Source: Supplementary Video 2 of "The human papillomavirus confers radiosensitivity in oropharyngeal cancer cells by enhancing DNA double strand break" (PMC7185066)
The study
The authors compare human oropharyngeal squamous cell carcinoma lines with and without human papillomavirus (HPV), and test how HPV and its E6 oncoprotein relate to cell shape, survival and DNA repair after gamma irradiation.

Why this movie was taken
It is part of the label-free live imaging of HPV-negative UPCI-SCC-089 and HPV-positive UPCI-SCC-099 cells. By the text and file order it is probably UPCI-SCC-099 after a single 10 Gy dose, but the file has no caption and no label for line or dose, so both are unsure. Cells were irradiated in suspension, plated in 6-well plates, left 4 h to attach, then filmed with a HoloMonitor M4 digital holographic microscope every 30 min for 48 h (97 frames). One panel, shown as a tilted 3D view. There is no fluorescent marker: colour and height report cell thickness, from 0 µm (black) through yellow, red and magenta to 12 µm (white). Scale bar 200 µm.

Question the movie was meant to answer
Do the shape, thickness, number and movement of the cells change over the two days of filming, and if so how?

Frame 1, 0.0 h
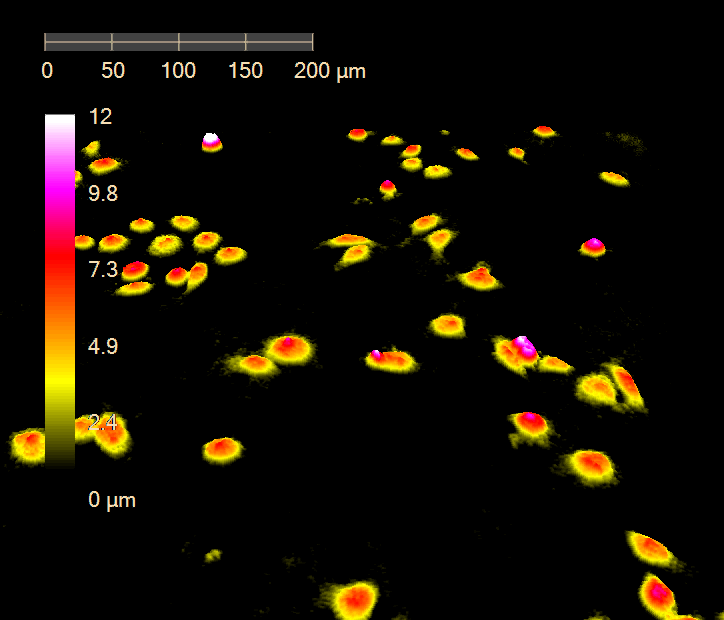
These are carcinoma cells from the oropharyngeal lining, probably the HPV-positive UPCI-SCC-099 line after 10 Gy, though the file confirms neither. Such epithelial cells grip the dish through integrin adhesions, flatten as actin pushes out thin lamellae, and round up again to divide or when they die. In HPV-positive tumours, E6 is known to send p53 for degradation, which weakens the G1 checkpoint. Cells with radiation-broken DNA then tend to stall in G2, or enter mitosis damaged and fail to divide properly. The two days ahead test whether these cells divide, enlarge and flatten, or detach and die.

About four hours after plating, most of the roughly 45 cells have attached and begun to spread. They form domes about 5–7 µm thick, probably highest over the nucleus, that thin to margins of 2–3 µm. Some have drawn out into spindles or extended ragged, thin skirts, so their adhesion machinery works. They sit singly or in loose clusters, with much bare substrate between them. A few remain compact and 10–12 µm tall; these could be late spreaders, mitotic cells or dying cells, and one frame cannot separate these. Thickness is inferred from optical phase, so dense contents could also raise it.

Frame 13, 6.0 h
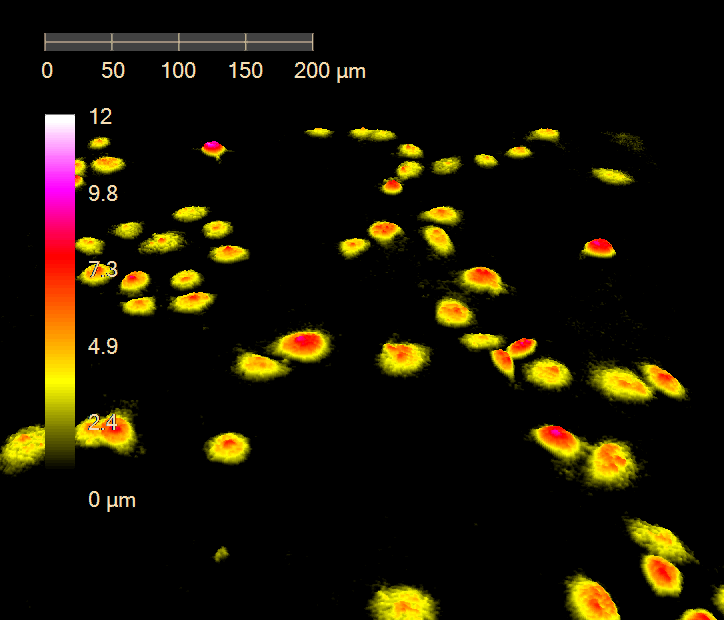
The cells are still settling onto the dish: most spread further and flatten, with many domes dropping from about 5–7 µm to 3–5 µm while their footprints broaden. Actin-driven protrusion and maturing integrin adhesions probably pull each cell out against the substrate. Slow recovery from suspension would look the same as an early radiation effect, so flattening alone does not separate them.

The tall pair in the right-hand cluster stays compact for about four hours, then lowers to roughly 7 µm and parts into two elongated cells. Late spreading of a doublet fits best; daughters of a recent division usually respread faster, but remain possible. A far, isolated cell is still rounded at about 10 µm, too long for an ordinary mitosis, so it is probably poorly attached, arrested or dying.

The cells shuffle locally and swap neighbours, and some spindles shorten into ovals. Cell number is roughly unchanged, with no clear division or death, compatible with checkpoint arrest but too early to show it.

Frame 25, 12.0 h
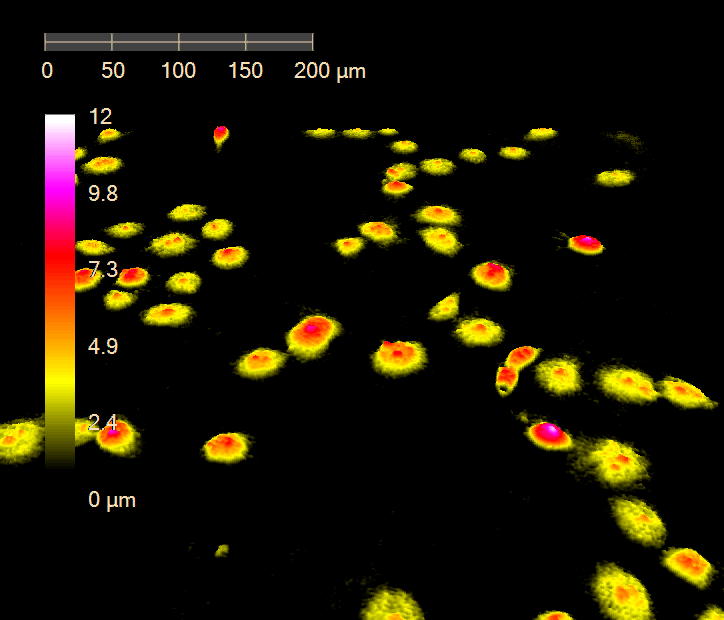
Spreading has largely run its course, and the cells now differ mainly in how they crawl. Most stay flat at 3–5 µm and move only a short way, but one thin spindle cell enters beside the right-hand group at about 7.5 h, presses against the tall cell there by 9 h, is tens of micrometres away by 10.5 h, and has left past the near edge by 12 h. That speed suggests rapid protrusion and contraction on weak adhesions. The tall cell peaks near 12 µm during contact and remains tall afterwards. The two bodies seen together at 9–10 h are therefore explained by this visitor, not by division.

The isolated rounded cells remain about 8–10 µm thick, yet they shift position and grow tails or fine processes. They are evidently attached and active, which weakens my earlier suggestion of dying cells. The former doublet repeatedly touches and separates without spreading, and from about 11 h its lower cell carries a small pit, probably a vacuole or a hole through thin cytoplasm.

Several other cells re-thicken, so flattening is not uniform. Number stays roughly constant with no clear division or death, consistent with arrest but not proof.

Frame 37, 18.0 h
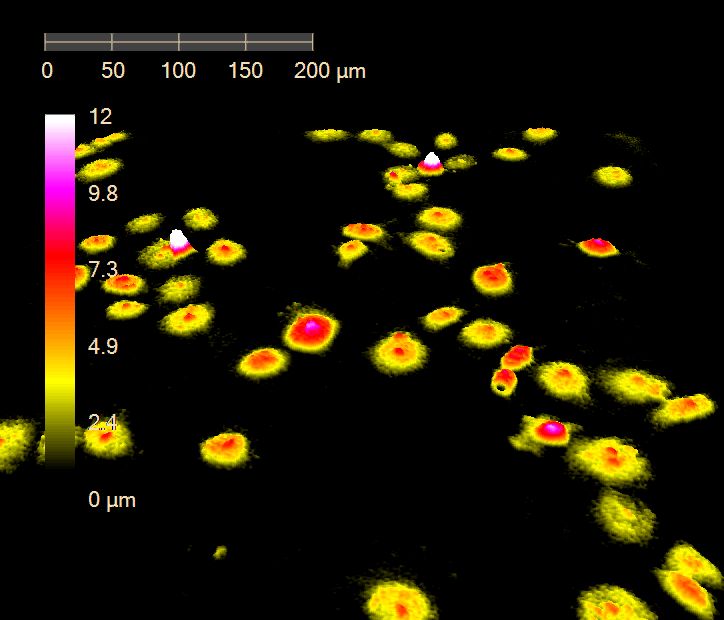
Some cells are now losing their flat shape, which suggests that damaged cells are reaching mitosis or dying. In the left cluster, a small flat cell of about 5 µm rounds up within half an hour, standing at 11 µm by 12.5 h and at the 12 µm ceiling by 13 h, then stays tall through 18 h without visible daughters. A second cell in the far-central group does the same between 16 and 17 h. Strong cortical contraction with released adhesions, as at mitotic entry, would fit. But the first cell's top is rough and many-peaked from the start rather than a smooth dome, and five hours is long for normal mitosis, so blebbing and dying detachment are at least as likely as a mitosis delayed by spindle or DNA damage. A third cell at the far-left edge is tall, then gone by 18 h among thin cells, so division there is possible but unresolved.

The tall cell of the right-hand group pushes out a ragged lamella from 16 h, so it may be spreading late. The doublet still joins and parts, and its lower cell keeps its pit in both states, which favours a vacuole or hole in that cell over a gap between the two. Most others stay flat.

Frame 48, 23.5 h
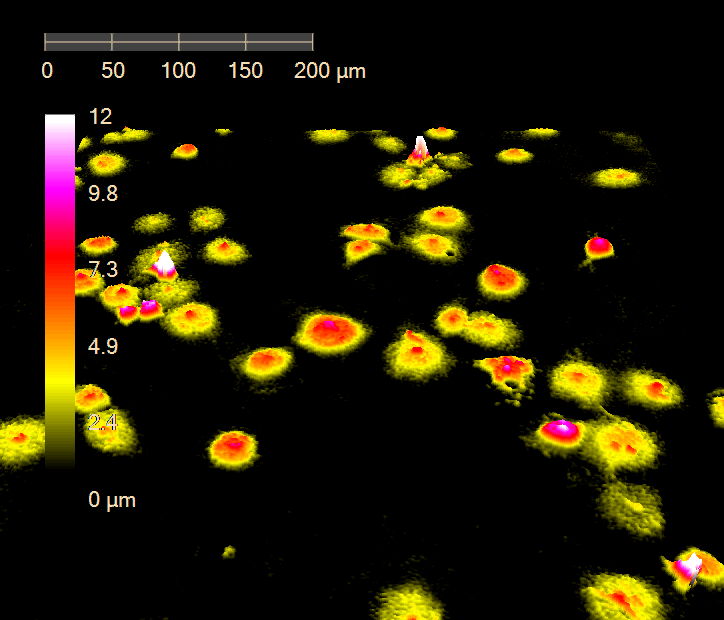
A cell now goes through a division that the film resolves, but its daughters do not stay spread. Low in the left cluster, a small flat cell rounds to over 10 µm at 21.5 h, and by 22 h two lobes of about 5–7 µm lie in its place, one pressed against a neighbour. They flatten further by 22.5 h, then pull in again and stand as two compact bodies near 10 µm by 23.5 h. Mitosis followed by both daughters losing their adhesions fits best; chromosome damage carried through mitosis could cause that, but is invisible here. No division was resolved in the preceding 21 h. Other HPV-positive head and neck cancer cells hold a long G2 arrest after irradiation (PMC8329549), so release from such a delay is possible, not shown.

The left-cluster cell that rounded at 12.5 h still reaches 12 µm after some eleven hours without daughters, and the far-central one has narrowed to a spike, though phase errors could sharpen it. Dying detachment fits both better than mitosis. At the near-right edge, one of a flat pair thickens slowly, then reaches 12 µm in the last hour with pointed, retracting margins.

The doublet merges by 20 h into one ragged, pitted body; overlap, engulfment or fusion could explain this. The right-hand tall cell withdraws its lamella by 21 h. Most others stay flat.

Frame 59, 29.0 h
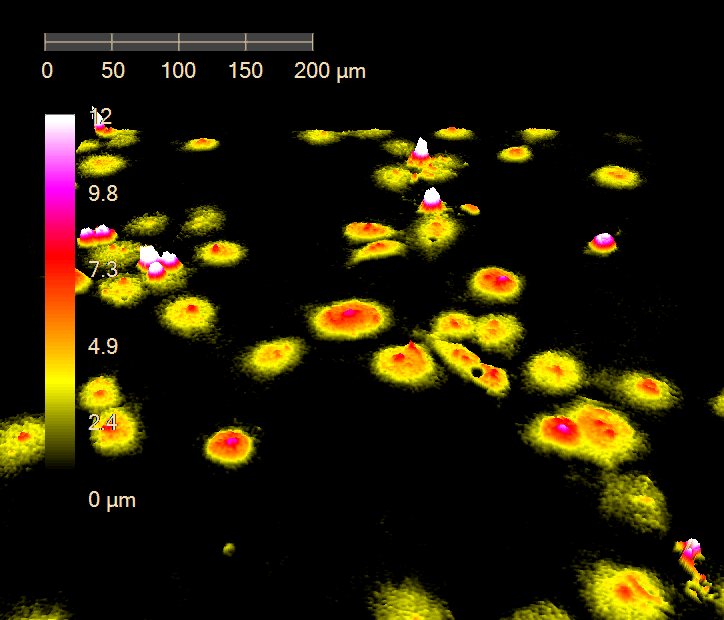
A second cell divides and its daughters also collapse. At the left edge a flat cell rounds above 10 µm at 25 h, gives two lobes by 26 h that flatten to about 4 µm by 26.5 h, and by 27–27.5 h tall, ragged bodies at the 12 µm ceiling stand there, still two at 29 h. This repeats the 22 h division, whose two daughters gather against the long-rounded cell and have stayed tall for over five hours. Cells that have already cleaved cannot still be held in that mitosis, so death of both daughters fits better than mitotic arrest.

Other cells collapse without dividing. The upper flat cell of the central pair contracts from about 6 µm to the 12 µm ceiling between 26 and 26.5 h, leaving a small fragment that is cut off by about 28 h. Mitotic rounding would explain the speed, but shed cytoplasm leans toward death. At the near-right edge, the peaked cell breaks into ragged pieces and its neighbour then thickens; death fits best.

Some cells recover. The ragged doublet stretches into a smooth, two-domed spindle. Its hole, which the lower cell already carried before they merged, now lies between the domes; a vacuole or hole in that cell fits, while fusion remains possible. The right-hand tall cell spreads against its neighbour, so its earlier withdrawal was reversible.

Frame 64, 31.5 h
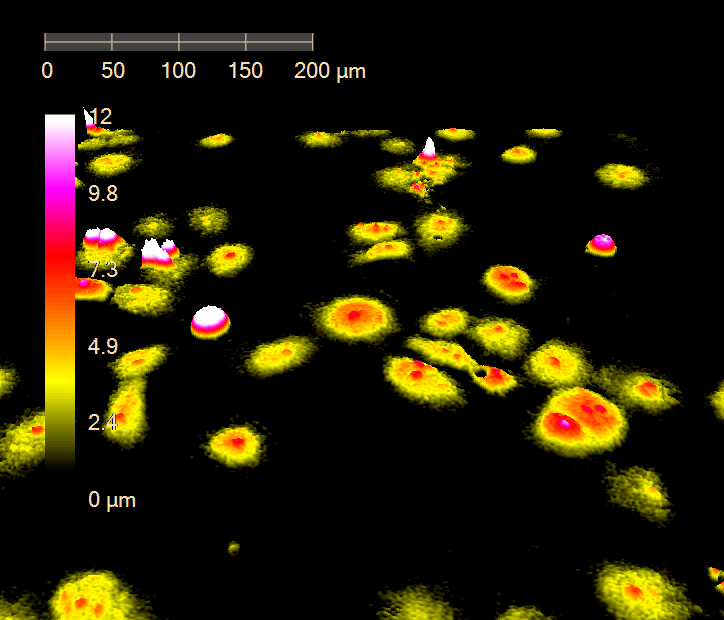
One cell now rounds in a way that fits mitotic entry better than death. The flat cell just below the left cluster, about 5–6 µm thick until 30 h, pulls in its whole margin within half an hour and swells to the 12 µm ceiling by 31–31.5 h. It forms a smooth, symmetric dome and sheds no fragments, as expected when cortical actomyosin contracts evenly and adhesions are released. Division itself is not yet seen.

The upper cell of the central pair shows the contrasting fate. It stays peaked for over four hours, shifts away from its partner, then collapses into small ragged remnants between 31 and 31.5 h, so death now outweighs mitotic rounding. The two left-edge daughters of the 26 h division remain at the ceiling after four hours without respreading, so they too are probably dying.

The two-domed spindle thins to a narrow waist, and its hole now sits within the lower lobe, ringed by a thin rim; this favours two cells pulling apart, one of them carrying a vacuole or cytoplasmic loop. The right-hand pair draws into one compact outline, but a seam at 31 h argues against fusion.

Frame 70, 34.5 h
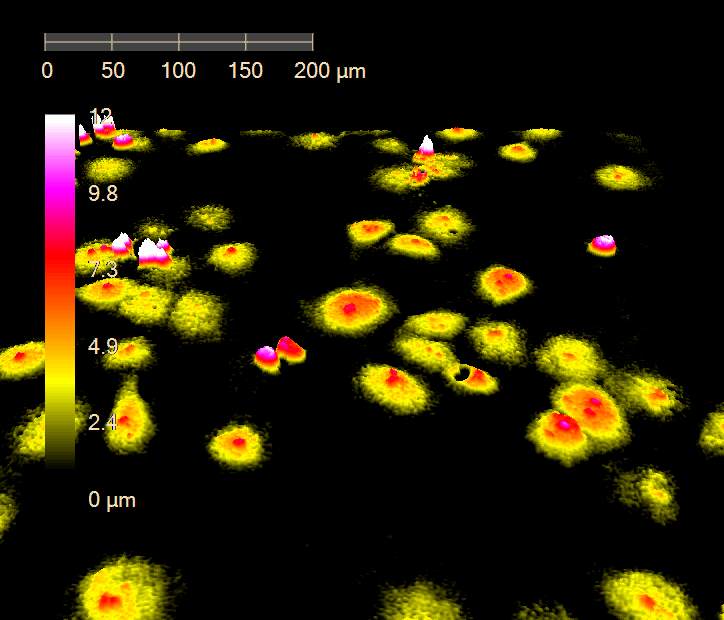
Two more cells get through mitosis, with different outcomes. The dome below the left cluster splits into two bodies by 32 h, confirming the mitotic entry I suspected, and both flatten to about 4–5 µm within the next hour. By 33.5 h only one broader, flat outline lies there, without a seam and covering about the area of the two daughters together. They therefore lie edge to edge rather than stacked, and probably refused through an uncut bridge, as occurs after failed cytokinesis; thickness alone cannot show whether two nuclei share one cytoplasm.

Another division follows nearby. An elongated flat cell contracts into a thick oval by 33.5 h, forms a dome near 12 µm by 34 h, and becomes two compact bodies by 34.5 h. That fast sequence probably reflects spindle assembly, then an actomyosin ring cleaving the cell. By contrast, the long-rounded left-cluster bodies stay tall; since two of them are daughters of the 22 h division, dying fits better than mitotic arrest.

The right-hand pair's seam deepens into a cleft, further weakening fusion. The holed cell and its former partner now meet only at a thin contact. The isolated rounded cell briefly extends a tail, then rounds again, so it remains active.

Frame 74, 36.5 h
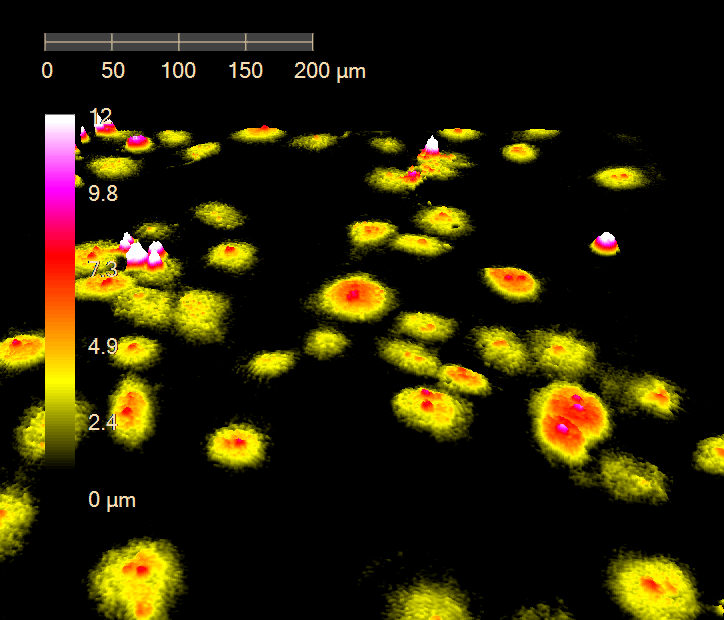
The latest division has now produced two separate daughters that stay spread, the clearest sign so far that some cells can pass through mitosis and cytokinesis. The two compact bodies flatten from roughly 8–11 µm to 4–5 µm within half an hour, as expected when mitotic cortical tension falls and integrin adhesions re-form. They still touch at a narrow point at 35 h, perhaps through a midbody bridge, then crawl apart, with bare substrate between them by 36.5 h. Separation argues against refusion here, but it does not show that their chromosomes were shared evenly. The pair born at 32 h, by contrast, remains one broad, seamless outline, which supports failed cytokinesis there.

The holed cell closes its gap over about 1.5 h while its thin rim draws in, and it lies beside its former partner as a separate body. A contracting cytoplasmic loop or an emptying vacuole would fit; a lasting gap between two cells now seems less likely.

The right-hand pair slides, extends a tail, then compacts again with its seam intact, so these remain two adherent cells. The left-cluster bodies shift but stay near 12 µm, consistent with death.

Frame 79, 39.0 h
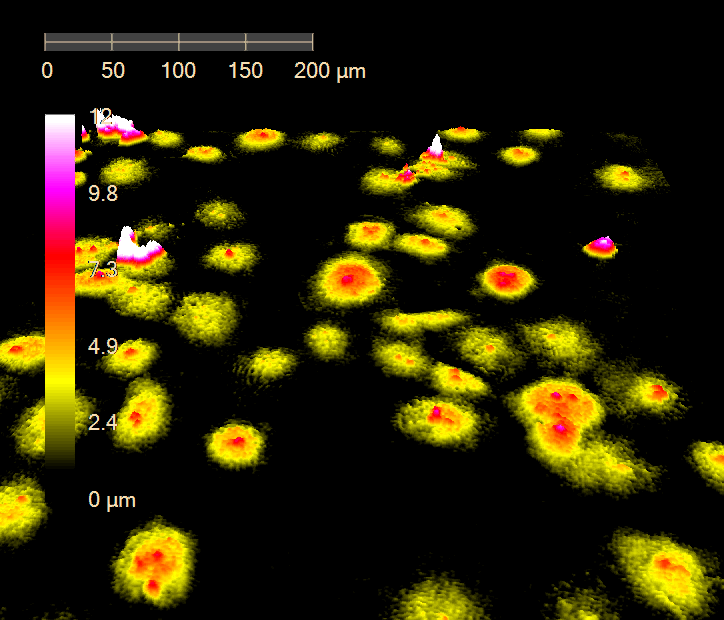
Another cell now passes quickly through mitosis, so a block on division, if the radiation imposed one, is not holding every cell. The flat central cell, about 3–5 µm thick at 36.5 h, rounds to roughly 10 µm by 37 h and reaches the ceiling by 37.5 h. It broadens at 38 h, as expected when the spindle elongates and the cortex begins to cleave, then drops to about 3–5 µm as two lobes by 38.5 h. At 39 h the lobes still form one slender, continuous outline, probably daughters held by a midbody bridge. Whether they separate or refuse is unsettled, and chromosome damage is invisible here.

This passage of under two hours makes the left-cluster bodies, still near 12 µm, look more clearly like dying cells; several are daughters that had already divided, so a held mitosis cannot explain those. A far-left cell, which had formed a 12 µm dome at about 35 h and sagged, regains that height, then turns ragged beside tall neighbours without visible daughters, which also leans toward death.

In the right-hand pair, the lower cell slides along its seam toward a thin neighbour, which supports two separate cells adhering.

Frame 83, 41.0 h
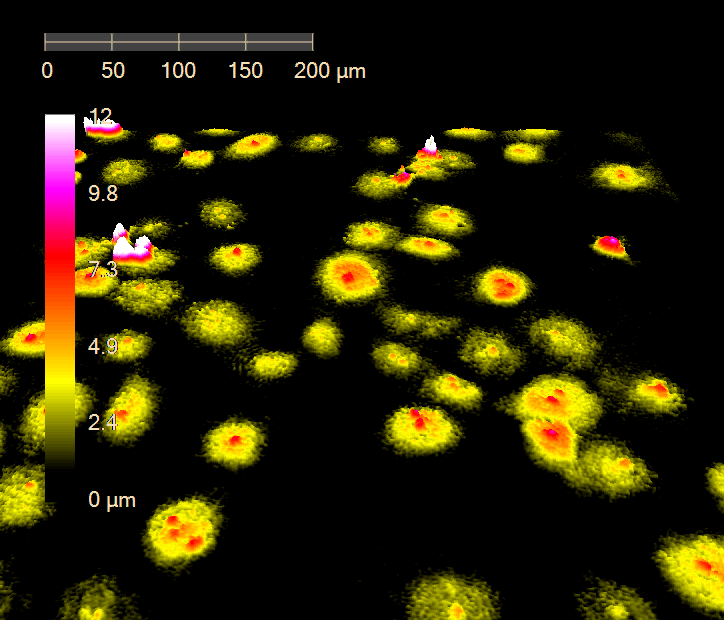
No cell rounds up or divides in these two hours, so the system is mostly in interphase crawling and spreading. The newest daughters, which finished rounding at about 38 h, keep flattening: their slender joined outline broadens and thins to roughly 2–3 µm as adhesions re-form. Two lobes are faintly distinguishable but still touch, so a persistent bridge, simple contact and refusion all remain possible.

The large near-left cell crawls inward while its broad thick centre thins, leaving about three peaks of 6–7 µm from 39.5 h to 41 h. In HeLa cells, holographic thickness maps show nucleoli as just such sharp peaks, because they are optically dense (PMC11169520), and many flat cells here carry one or two. Several nucleoli are therefore the likeliest source; whether they share one enlarged nucleus or lie in several nuclei after failed division needs a DNA marker.

In the right-hand pair, the lower cell narrows and the seam becomes a sharper notch, further supporting two adherent cells rather than one fused cell. The isolated rounded cell regrows a short tail, so it is still active. The left-cluster bodies remain near 12 µm without respreading, consistent with death.

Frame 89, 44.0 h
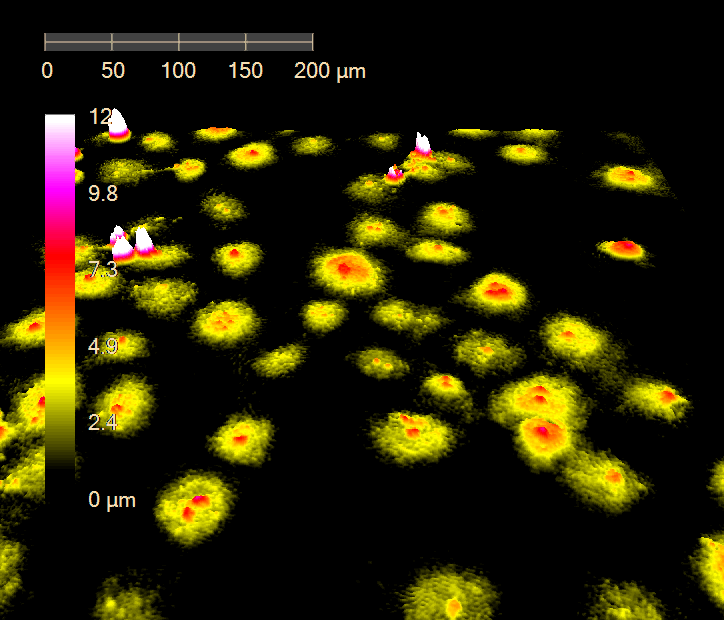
The cells remain mostly in interphase, and the large near-left cell seems to be reorganising its nucleus. Its three or four thick peaks shift and drop to two by about 43 h, then draw close by 44 h, the larger reaching roughly 8 µm. Nucleoli behave like liquid droplets in other cells and can fuse, so merging nucleoli in an enlarged nucleus now fit better than several nuclei, although peaks may also overlap or pass above one another.

The isolated rounded cell alternates between compact and tailed shapes until 43 h, then broadens into a smooth oval by 44 h as its top falls from about 10 to 7 µm. After nearly two days it is probably strengthening its adhesions, so my early "arrested or dying" reading looks unlikely, though it may round again.

The newest daughters still share a two-lobed outline, leaving bridge, contact or refusion open. In the left cluster, one tall body shifts away from its neighbour without flattening. No cell clearly divides.

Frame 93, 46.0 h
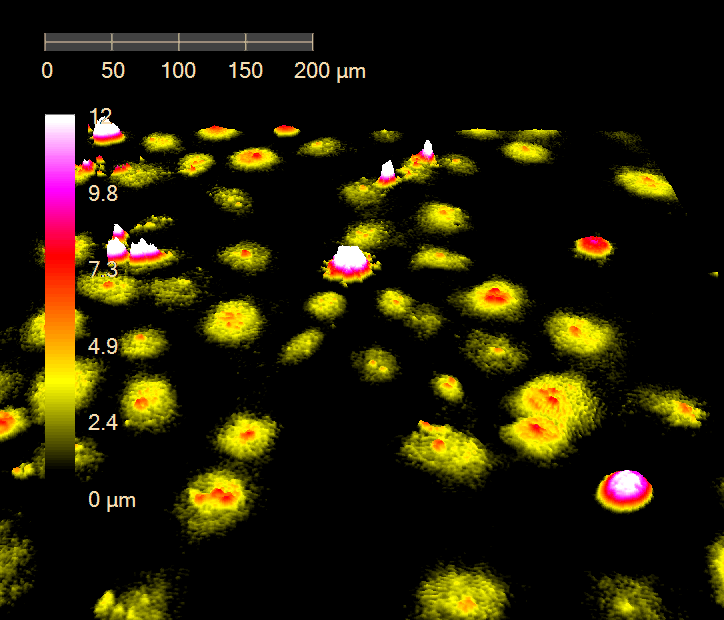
Two more cells round up within half an hour each, so cells are still reaching mitosis, or failing, late in the second day. The large central cell, about 5–6 µm thick at 45 h, contracts to the 12 µm ceiling by 45.5 h; its margin then turns ragged, which could be retraction fibres left by mitotic rounding or blebbing before death. The cell below the right-hand pair first draws clear of its neighbours and thickens, then by 46 h forms a smooth, symmetric dome, so mitotic entry fits better there. Neither has divided.

The daughters from about 38 h now show two distinct lobes with only a thin contact. That argues against refusion, although a bridge may persist.

The near-left cell's peaks separate again into about three by 46 h, so I leaned too far toward merging nucleoli; several nuclei, or shifting nucleoli, remain possible. The isolated cell regrows a tail, then compacts at roughly 8 µm, so its flattening was not sustained.

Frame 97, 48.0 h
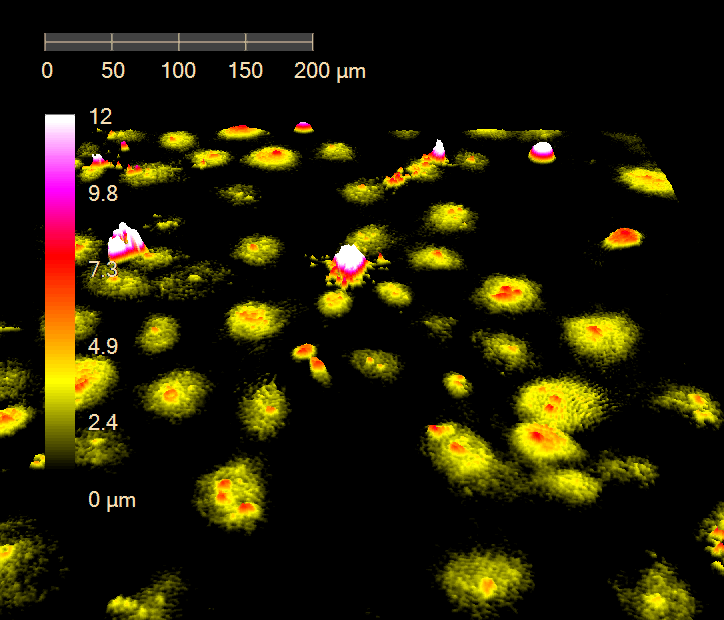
Cells are still dividing at the end of the second day, and one does so for a second time. A small daughter of the 34.5 h division, followed without a break since, rounds by 47 h with a trailing fibre, probably a retraction fibre, and by 48 h has cleaved into two bodies that still touch, perhaps through a midbody. It has run from one division to the next in about 13.5 h, so that lineage is not arrested. The smooth dome below the right-hand pair, still at 12 µm at 46.5 h, becomes two adjoining bodies of about 3–5 µm by 47 h, which confirms mitotic entry; the daughters then flatten as their adhesions re-form. A far-right flat cell rounds to a smooth 12 µm dome by 47 h, undivided so far.

The large central cell differs: after 2.5 h at the ceiling it is ringed by scattered fragments, so death now outweighs mitosis. A cell at the near-right edge also breaks into ragged pieces by 47 h. The daughters from about 38 h stand apart, making refusion unlikely, whereas the pair born at 32 h is still one broad cell. The near-left cell's three peaks spread wider, further weakening merging nucleoli.

Over two days, most cells flattened and kept crawling, while some divided and others stayed tall or fragmented. Any arrest was therefore incomplete, but without an unirradiated control the radiation effect cannot be judged.

